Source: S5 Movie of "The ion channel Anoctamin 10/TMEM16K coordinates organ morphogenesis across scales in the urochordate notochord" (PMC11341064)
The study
The authors use CRISPR/Cas9 in the notochord, a tubular organ of only 40 cells in Ciona, to disrupt Ano10, a member of the Anoctamin family of membrane proteins. They combine this with drugs and live imaging of cell shape, cytoskeleton and calcium during notochord formation.

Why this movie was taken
It is the Ano10 CRISPR example in a set that also has a negative control and a rescue, each in a separate movie. Notochord cells express the calcium sensor GCaMP8f from the Brachyury promoter (brighter when calcium rises). It is filmed at the stage when notochord cells normally crawl in both directions along the forming tube. Single panel; each frame is a sum projection of a confocal volume of 8 to 10 slices, shown in false colour (apparently blue for dimmer, green for brighter; no colour scale is shown). 100 frames, about 4.5 s apart, clock 0 to 445 s. Scale bar 31 µm.

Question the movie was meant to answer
What does the calcium signal in notochord cells look like over time at this stage when Ano10 is targeted, and where in the cells does it change, if at all?

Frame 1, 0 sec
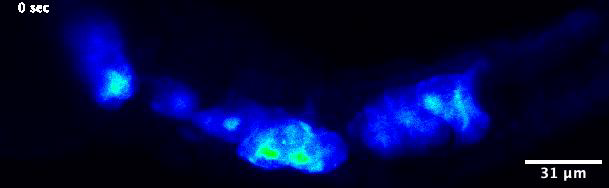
The notochord of the *Ciona* tail is a single row of 40 cells that becomes a tube: neighbouring cells secrete fluid into extracellular pockets between them, then flatten and crawl in both directions along the sheath until the pockets join into one lumen. Crawling depends on actomyosin at the leading edges and cortex, and calcium is a plausible regulator of it, through calmodulin and myosin light chain kinase. Anoctamins are ion channels and lipid scramblases, and in other cells Ano10 has been linked to calcium release from the ER. This experiment asks whether notochord cells keep their calcium activity when Ano10 is targeted.

At the start, GCaMP8f signal comes from separate groups of cells along the curved axis. The dim stretches between them probably reflect mosaic plasmid inheritance or cells out of focus, not necessarily low calcium. Within cells the sensor is uneven: a central pair or cluster is brightest, with two compact interior patches, and a thin neighbouring cell holds one round spot that could be its nucleus or perinuclear cytoplasm. Because a sum projection also brightens with sensor amount and cell thickness, one frame cannot separate high calcium from high expression. Only changes over time within the same cell will tell.

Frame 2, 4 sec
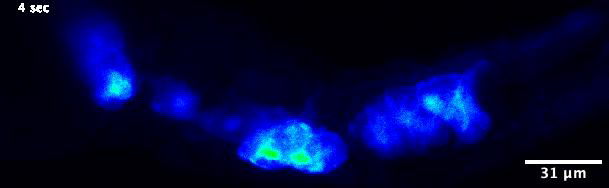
The thin cell beside the bright central cluster has lost much of its GCaMP8f signal within one 4 s interval, both in its round spot and in the cytoplasm around it. The amount of sensor cannot drop that fast, and neighbouring cells hold their brightness, which argues against a focus shift or general bleaching. The cell's calcium therefore probably fell, and the first frame caught it during a transient whose start was not filmed. GCaMP8f responds faster than this frame interval, so the fall would reflect calcium being pumped back into the ER or out across the plasma membrane. So at least one cell in this Ano10-targeted notochord can still change its calcium, although mosaic CRISPR may have left that cell unedited.

A fainter spot remains in the same place, which suggests a thicker or sensor-rich region such as the nucleus. The central cluster keeps its two bright patches, so it could have sustained high calcium or simply more sensor.

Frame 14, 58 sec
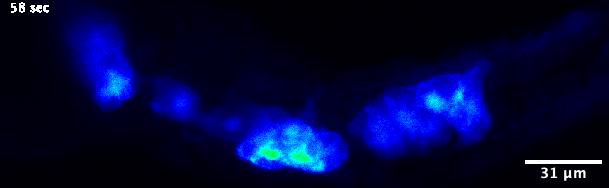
The outermost cell of the group beyond the central cluster changes shape in this minute: its free margin, concave at first, fills outward by about 2.5 µm, most of it between 27 and 50 s. Neither end of the central cluster moves with it, so whole-tissue drift is an unlikely cause. The cell could be bulging or crawling into the space, or an unlabelled fluid pocket or neighbour that indented it could be receding; GCaMP8f cannot separate these.

No cell fires a cell-wide calcium spike and no wave passes. A streak of GCaMP8f signal in the same region concentrates at one end by about 22 s, lengthens along the cell near 31 s, then brightens at that same end near 40 s as the rest fades, while the zone behind the advancing margin brightens. This coincidence favours sensor-rich cytoplasm shifting as the cell reshapes, though local calcium release or entry could contribute. The compact round patch beside the streak barely changes, so focus or bleaching is unlikely.

The bright end of the cell at the far end of the row dims, fastest between about 13 and 36 s, while the rest of that cell holds, perhaps a slow fall in calcium. The thin cell and central cluster show no transient.

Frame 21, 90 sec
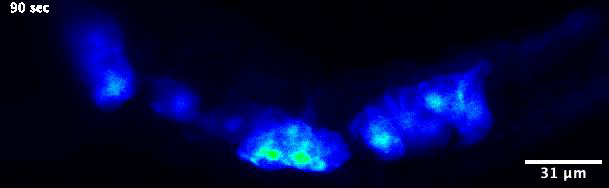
A single notochord cell fires a calcium transient at the end of the time window. This cell lies at the edge of the group facing the central cluster. It stays near baseline through 85 s, then brightens abruptly by 90 s. The sensor content cannot rise that fast and adjacent cells hold steady, so calcium itself almost certainly jumped, through release from the ER or entry across the plasma membrane; GCaMP8f cannot tell which.

The rise spreads through much of the cell, lighting up its outline, but is strongest in one compact region that was already slightly brighter at rest. That spot may be the nucleus or thicker cytoplasm rather than the site of release. The signal stops at the border with the next cell, so there is no sign yet of calcium passing between neighbours.

This is the first onset caught here, and it strengthens the reading of the thin cell's early fall as the end of a transient. Ano10 targeting has therefore not silenced every cell, though this one may be unedited.

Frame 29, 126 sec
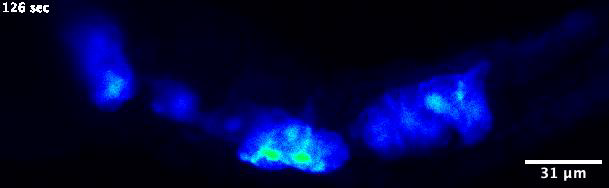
The cell that fired at 90 s now clears its calcium, returning close to its resting GCaMP8f level by about 121 to 126 s. The rise took less than one frame interval, but the fall lasts roughly 30 s and is not smooth: the signal drops to 99 s, partly recovers at 103 s, then declines through 112 s to near rest at 121 s. Neighbouring cells show no such bump at 103 s, so it belongs to this cell. GCaMP8f releases calcium far faster than this, so the decline probably reflects pumping into the ER and out of the cell, with a second, smaller burst of release or entry prolonging it.

The compact region stays brightest during the decline, then nearly merges with the surrounding cytoplasm. Much of its peak brightness was therefore calcium-dependent, not just thickness or extra sensor; slower clearance from a nucleus is one possible reason it stands out.

The adjoining cells stay steady throughout, so this transient ended without visibly triggering them. The firing cell shows no obvious contraction or crawling in response, and the central cluster remains bright without a clear transient.

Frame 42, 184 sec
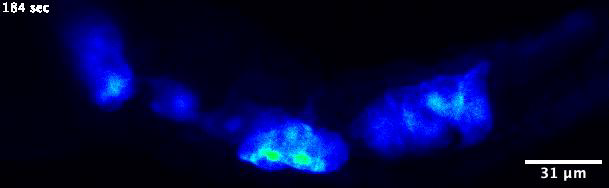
The Ano10-targeted cells fire no cell-wide calcium transient in this minute, but local activity continues in the cell group beyond the central cluster. The GCaMP8f streak noted earlier, beside the round patch, keeps changing. It is concentrated toward one end at 126 s, spreads along its length by 144 s and weakens at 153 s. At 166 s it shows two separate foci, then by 175 s a broader band reaching toward the patch, which persists at 184 s.

The patch itself holds nearly steady, so a focus shift is unlikely. Recurrence at the same site suggests repeated small calcium releases or entry, probably near a cell margin, and the brief second focus is hard to explain by slow cytoplasmic flow alone. Rearranging sensor-rich cytoplasm remains possible.

The cell that fired at 90 s stays near baseline, and the thin cell remains quiet, so neither shows a rapid repeating rhythm. The central cluster's two stable patches increasingly favour high sensor content, though sustained calcium is not excluded. No cell visibly crawls.

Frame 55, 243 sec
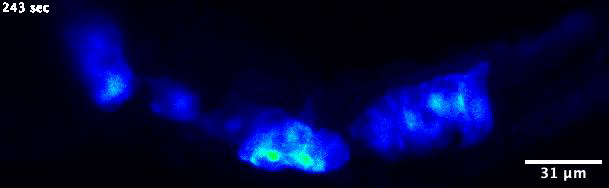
The Ano10-targeted cells again fire no cell-wide calcium transient, so none has followed the event at 90 s for about two minutes after its decay. A transient as slow as that one, with a 30 s decline, would have been easy to see. Calcium activity here is therefore sparse, although only the control movie can show whether that is abnormal.

Weak local fluctuation continues in the GCaMP8f streak beside the round patch. The streak narrows by 193 to 202 s, broadens toward the patch around 216 to 225 s, weakens at 234 s and is compact again at 243 s. Small calcium releases or entry near a cell margin could explain this. However, the patch and another bright region in the group also look sharper at 243 s, so a slight focus change may contribute to that last step, and I hold the local-calcium reading less firmly.

The central cluster keeps its two patches with only minor changes, and no cell visibly crawls or changes shape.

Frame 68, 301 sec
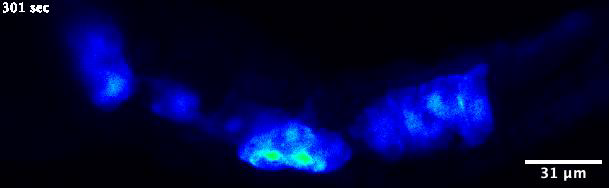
The Ano10-targeted cells still fire no cell-wide calcium transient, so it is now about 210 s since the last onset at 90 s. A central-cluster cell holding high calcium through repeated transients should fluctuate. Its two patches barely change, which again favours high sensor content, although steadily raised calcium remains possible.

The one site that keeps changing is the GCaMP8f streak beside the round patch. It lengthens along the probable cell margin by 252 s, joins the patch through a curved band at 261 to 270 s, is weighted toward the band's side at 283 s, and is a short focus again by 301 s. The band suggests that streak and patch belong to one cell, the patch perhaps being its nucleus and the streak its peripheral cytoplasm. Small, repeated calcium release or entry there could explain the changes, but the gradual shifts in shape fit moving cytoplasm about equally well. Neither spreads to neighbouring cells, and no cell visibly crawls.

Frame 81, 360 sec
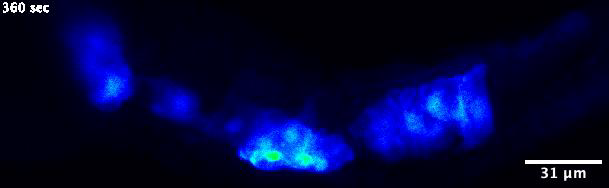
The central cluster pushes out a protrusion toward the next cell group in this interval. Its tip stands still to 320 s, advances about 1.5 µm by 324 s and just over 2 µm by 328 s, draws most of that back by 346 s, then extends again to about 1.7 µm from 351 s. The cluster's other end does not move with it, so drift is an unlikely cause. An advance within seconds, partly withdrawn, would fit a bleb or lamellipodium-like probing; neither membrane nor actin is labelled to say which, and a depth change could contribute. GCaMP8f behind the tip does not rise beforehand, so no large calcium transient preceded it.

No cell-wide transient occurs, now about 270 s after the 90 s onset, and the cell that fired then and the thin cell remain at rest. Within the cluster, the bright patch nearer the advancing tip dims while the other holds, so the pair is not perfectly steady; bleaching, depth or a slow fall in calcium could explain it.

The GCaMP8f streak lengthens by 310 s, spreads into a wider, dimmer wedge at 319 to 333 s, brightens again at 342 to 351 s while a band reaches the round patch, then fades by 360 s. The patches on either side hold, which modestly favours local calcium release or entry over focus; shifting cytoplasm could still produce the spreading. Because the streak lies between two round patches, probably nuclei, it may mark a contact between two cells.

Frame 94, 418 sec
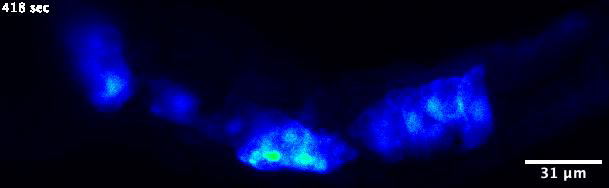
The central cluster's protrusion toward the next group lengthens again: its tip steps from about 1.7 to just over 3 µm beyond its starting position at 369 s, then eases back to about 2.3 µm by 414 to 418 s. The signal behind the tip falls slightly as it extends, as expected if cytoplasm thins there, and no calcium rise precedes the step. This stepwise advance is the clearest crawling-like movement so far, but the tip does not visibly reach the neighbouring group.

The cells still fire no cell-wide calcium transient, about 330 s after the 90 s onset. Any regular rhythm in the cell that fired would have to be slower than that.

The GCaMP8f streak goes through another weak cycle. It breaks up and dims by 369 to 378 s, re-forms as a narrow line at 387 s, is brightest near one end at 400 s, dims at 409 s and is a short focus again at 418 s. The line keeps its place between two fairly steady round patches, which modestly favours recurring local calcium release or entry at a cell border. Thin cytoplasm shifting through the imaged slices could still contribute. A curved band again links the streak's base to the first patch around a dimmer interior, clearest at 409 to 418 s, which favours assigning both to one cell, with the dim interior perhaps a vacuole or fluid pocket.

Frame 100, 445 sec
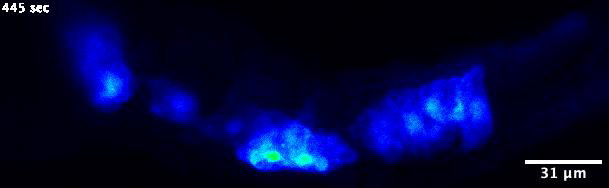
The Ano10-targeted cells end the recording without another cell-wide calcium transient. The cell that fired at 90 s is still near baseline 355 s later, so it shows no repeating rhythm on this timescale. The central cluster's tip extends once more, to over 3 µm beyond its start at 423 s, and eases back slightly by 445 s. The GCaMP8f streak between the two round patches stays a narrow line to about 432 s, shortens, then becomes a broader, softer focus by 445 s. The patches beside it change little, so this is either a weak local calcium change or moving cytoplasm.

Over the whole 445 s, these cells gave one complete transient confined to one cell, one probable decay at the start, and weak recurrent fluctuation near a probable cell border. No wave passed between neighbours. Movement was limited to local margins: the outermost cell of the next group filled outward early, and the cluster's tip advanced in steps after 320 s. Sparse signalling would fit a role for Ano10 in calcium release or entry, though mosaic editing means I cannot say which cells lost it. The central cluster faded only gradually, one patch more than the other, which fits sensor content better than active signalling.

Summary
*Ciona* notochord cells secrete fluid pockets between themselves, then crawl in both directions along the sheath until the pockets join into one lumen. Calcium may regulate the actomyosin that drives this crawling. In this Ano10-targeted notochord, GCaMP8f reports sparse activity. A thin cell beside the bright central cluster lost signal between 0 and 4 s, probably the end of a transient. At 90 s one cell, at the edge of the next group, raised its calcium within a frame interval and cleared it over about 30 s, with a partial second rise at 103 s, while its neighbours stayed steady. No other cell-wide transient followed by 445 s. A streak between two round patches, probably nuclei, fluctuated weakly throughout, through local calcium changes or shifting cytoplasm. The central cluster's bright patches faded gradually, one more than the other, and most likely reflect sensor content. Two margins moved: the outermost cell of the next group filled outward by about 2.5 µm in the first minute (over 4 µm by 200 s, partly with a shift of the group), and the cluster's tip, still until 320 s, advanced about 3 µm in abrupt, partly reversed steps.

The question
When Ano10 is targeted, calcium is mostly steady, with rare transients confined to single cells. The clearest is the rise at 90 s, which fills much of one cell, peaks in a compact, possibly nuclear region, and is nearly gone by about 126 s. The fall from 0 to 4 s is a probable second event. Weak changes recur at a probable cell border. No wave passes between cells.

The paper's control movie, also about 447 s, looks very different. Each of nine cells I followed there fired two to five times, most about 140 to 170 s apart, with brief transients of roughly 7 to 11 s at half height; neighbours sometimes fired seconds after one another. In the rescue movie transients are again widespread, and several cells fire repeatedly. The comparison therefore supports fewer transients when Ano10 is targeted. It remains one animal per condition, with different display scales and frame intervals, mosaic expression here, and no knowledge of which cells were edited.

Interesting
1. The 90 s transient rises within 4.5 s and lasts about 20 s at half height, longer than the control transients I measured, with a second small rise at 103 s, and it stops at the cell's border. The rise is near certain; its source is unknown. Losing Ano10 might make release rarer and clearance slower, but one event cannot show that, and the thin cell's fall took under 5 s. Thapsigargin, calcium-free seawater and gap-junction blockers, with faster imaging and many cells, would separate release, entry and coupling.

2. The streak between the two round patches brightens and fades repeatedly in place, at irregular intervals mostly of 25 to 60 s. It could mark calcium microdomains at a cell contact, perhaps ER–plasma membrane junctions. My confidence is low to moderate, because moving cytoplasm fits too, especially in the first minute, when the nearby margin changed shape. Co-expressing a calcium-insensitive red protein and a membrane marker would decide.

3. The cluster's tip jumps forward at about 324, 351, 369 and 423 s, with partial withdrawals between, and no visible transient precedes it. Cells with sparse calcium signalling may still protrude but fail to sustain the advance, or these may be blebs rather than crawling. I am confident that the outline moved, but not about its cause, because a depth change could contribute. A membrane and actin marker in 3D with a ratiometric calcium sensor, compared with controls, would test it.

